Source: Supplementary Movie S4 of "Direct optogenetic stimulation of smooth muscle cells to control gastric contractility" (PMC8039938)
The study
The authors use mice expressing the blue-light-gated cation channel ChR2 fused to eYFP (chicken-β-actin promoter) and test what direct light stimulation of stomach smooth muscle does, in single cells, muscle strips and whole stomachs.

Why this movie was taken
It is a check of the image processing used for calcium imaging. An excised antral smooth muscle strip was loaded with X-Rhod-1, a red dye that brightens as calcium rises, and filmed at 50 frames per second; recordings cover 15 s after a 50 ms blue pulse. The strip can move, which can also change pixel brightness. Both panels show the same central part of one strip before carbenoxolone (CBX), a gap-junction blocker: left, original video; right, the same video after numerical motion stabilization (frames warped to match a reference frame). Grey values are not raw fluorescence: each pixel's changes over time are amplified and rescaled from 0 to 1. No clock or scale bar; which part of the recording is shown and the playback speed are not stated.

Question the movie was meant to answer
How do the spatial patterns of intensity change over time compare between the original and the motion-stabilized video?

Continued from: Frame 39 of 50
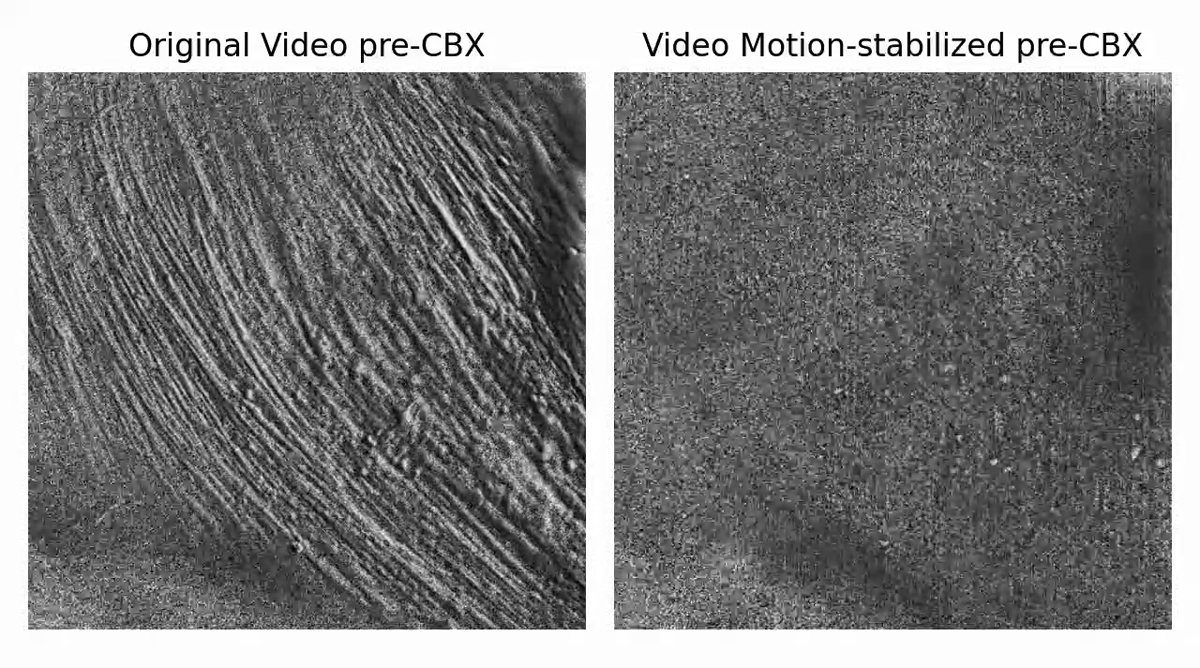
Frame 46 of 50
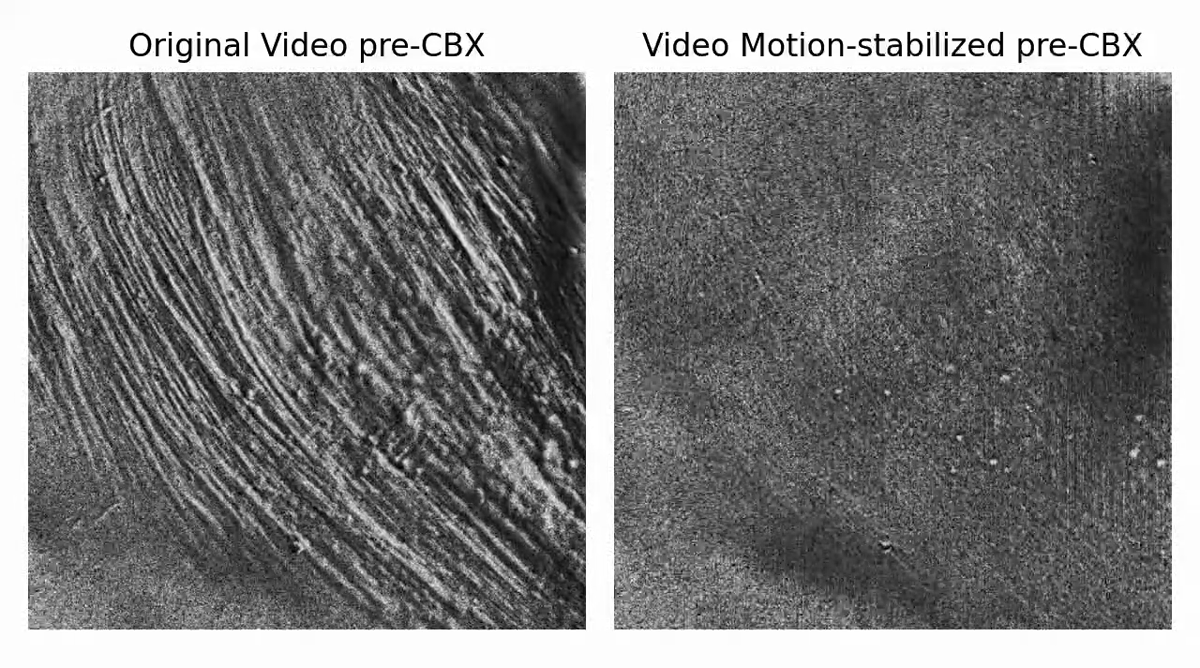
The muscle strip has probably come close to its pre-rise state: the X-Rhod-1 signal stops falling around frame 43 over much of the stabilized tissue and breaks into weak patches. The lower left corner lightens slightly, while the right margin's dark zone keeps deepening. Calcium entry and removal may be back in balance in most cells, at a level still somewhat above the starting one. The right margin behaves differently because it seems to track the strip's edge, which is still sliding outward, so residual focus, thickness or warping probably shapes it. The lower bundle border stays dark and its left part darkens further after stabilization, against slightly lighter tissue in the corner. No front crosses the strip.

The bundles approach their starting position, with unstabilized striations strengthening slowly in an unchanged pattern of light strands on dark. The stabilized bright specks persist in place, and a faint fibrous streak appears right of centre, both probably misaligned texture. Movement this nearly reversed is expected of a contraction and relaxation, although drift back would look similar.

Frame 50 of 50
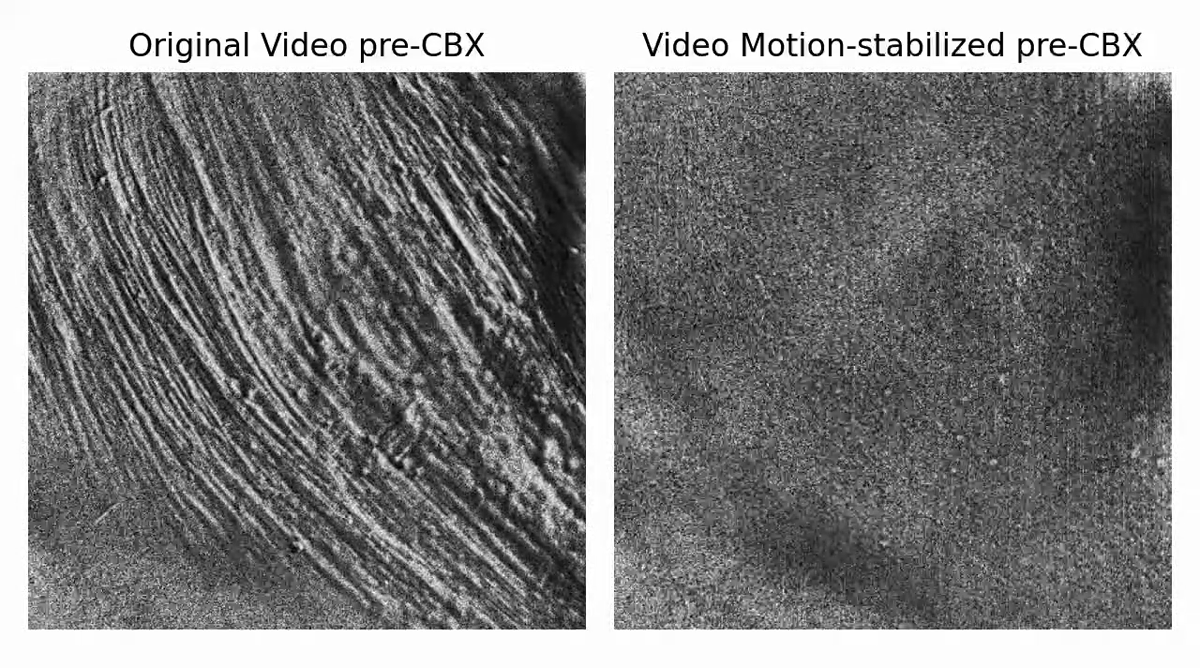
The muscle strip is close to rest mechanically: the bundles barely move, about an eighth of their greatest excursion remains, and their unstabilized striations keep the same strong pattern of light strands on dark. The X-Rhod-1 signal does not fall further in the centre, where about a fifth of the rise persists. The lower right of the stabilized tissue lightens modestly and the lower bundle border loses a little of its darkness, while the right margin stays dark. Calcium settling slightly above its starting level could do this, but so could residual focus, warping or slow bleaching-like drift in the dye; no front or second broad rise appears.

The stabilized bright specks weaken gradually while the striations do not. A small change in alignment error explains this better than local calcium release.

Across the clip, striations reversed with movement and stabilization removed most of them, whereas the slow, broad rise and fall survived, starting and ending almost together with the movement. That fits calcium changing together in coupled cells and driving a contraction, though a close match in timing also means compaction or focus could add to the signal. Coupling is untested here.

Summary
Antral smooth muscle cells lie in bundles and are coupled by gap junctions. Depolarization, here through ChR2, opens L-type calcium channels, and calcium-calmodulin then activates myosin; SERCA and membrane pumps later clear the calcium. Only frame numbers are available as times, and the light pulse is not marked. Movement and the stabilized X-Rhod-1 signal both began by frames 3–4. The signal rose through the whole muscle almost at once, steepest between frames 4 and 8, and was half-way up near frame 6, as was the movement. Both peaked around frames 14–15, were easing by 18, and were half-way back near frame 28. By frame 50 about an eighth of the displacement and a fifth of the central signal remained. A companion recording of the same frames shows the strip's right edge sliding inward and the field narrowing by about 1.5% across the visible bundles, with no measurable shortening along them. One contraction and relaxation with a shared calcium transient is the likely reading, but force was not measured and compaction or focus could add to the signal.

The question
The movie answers this clearly for the image pattern and partly for calcium. In the original, fine light and dark striations along the bundles dominate and swap polarity as the tissue moves: light on dark at frames 1 and 50, dark on lighter tissue at 8 and 22, light again at 32. Stabilization removes nearly all of them, leaving noise, a few specks that also swap polarity, and faint fibrous streaks. The slow, broad rise and fall survives, with its strongest swings at the right margin and lower bundle border. No front crosses the muscle; the time of half-rise differs by only a fraction of a frame away from the right margin. Fine patterns were therefore mostly motion. Broad ones could be calcium, focus or thickness: in other optical maps tracking leaves small residual artefacts, larger near image boundaries, and cannot remove lighting changes [PMC6224482].

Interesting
First, the tissue narrowed across the visible strands rather than along them. Another muscle layer running crosswise may have pulled, or the strand ends may have been held, with neighbouring tissue pushing from the right. Confidence is moderate for the direction and low for the cause; force recorded along both axes, with the layers separated, would test it.

Second, the signal kept nearly the same time course as the movement, ahead by less than a frame at half-rise and half-fall in the centre. Calcium leading force by a short lag would fit, but so would compaction concentrating the dye. In the companion recording the central muscle brightened by about 3%, more than narrowing alone would give, and the blurred tissue beyond the lower border hardly changed, so a calcium part is likely. Confidence is moderate; a calcium-insensitive reference dye, or blebbistatin to stop contraction, would separate them.

Third, regions differ. The right margin rose later than the centre and kept darkening to the end, as the strip's sliding edge would; the lower border brightened more than twice as much as the centre. Cells may vary in calcium response, but edge, thickness or focus is likelier. Confidence is low; the same reference dye would help, and comparing timing before and after carbenoxolone would then test whether coupling evens out the response.

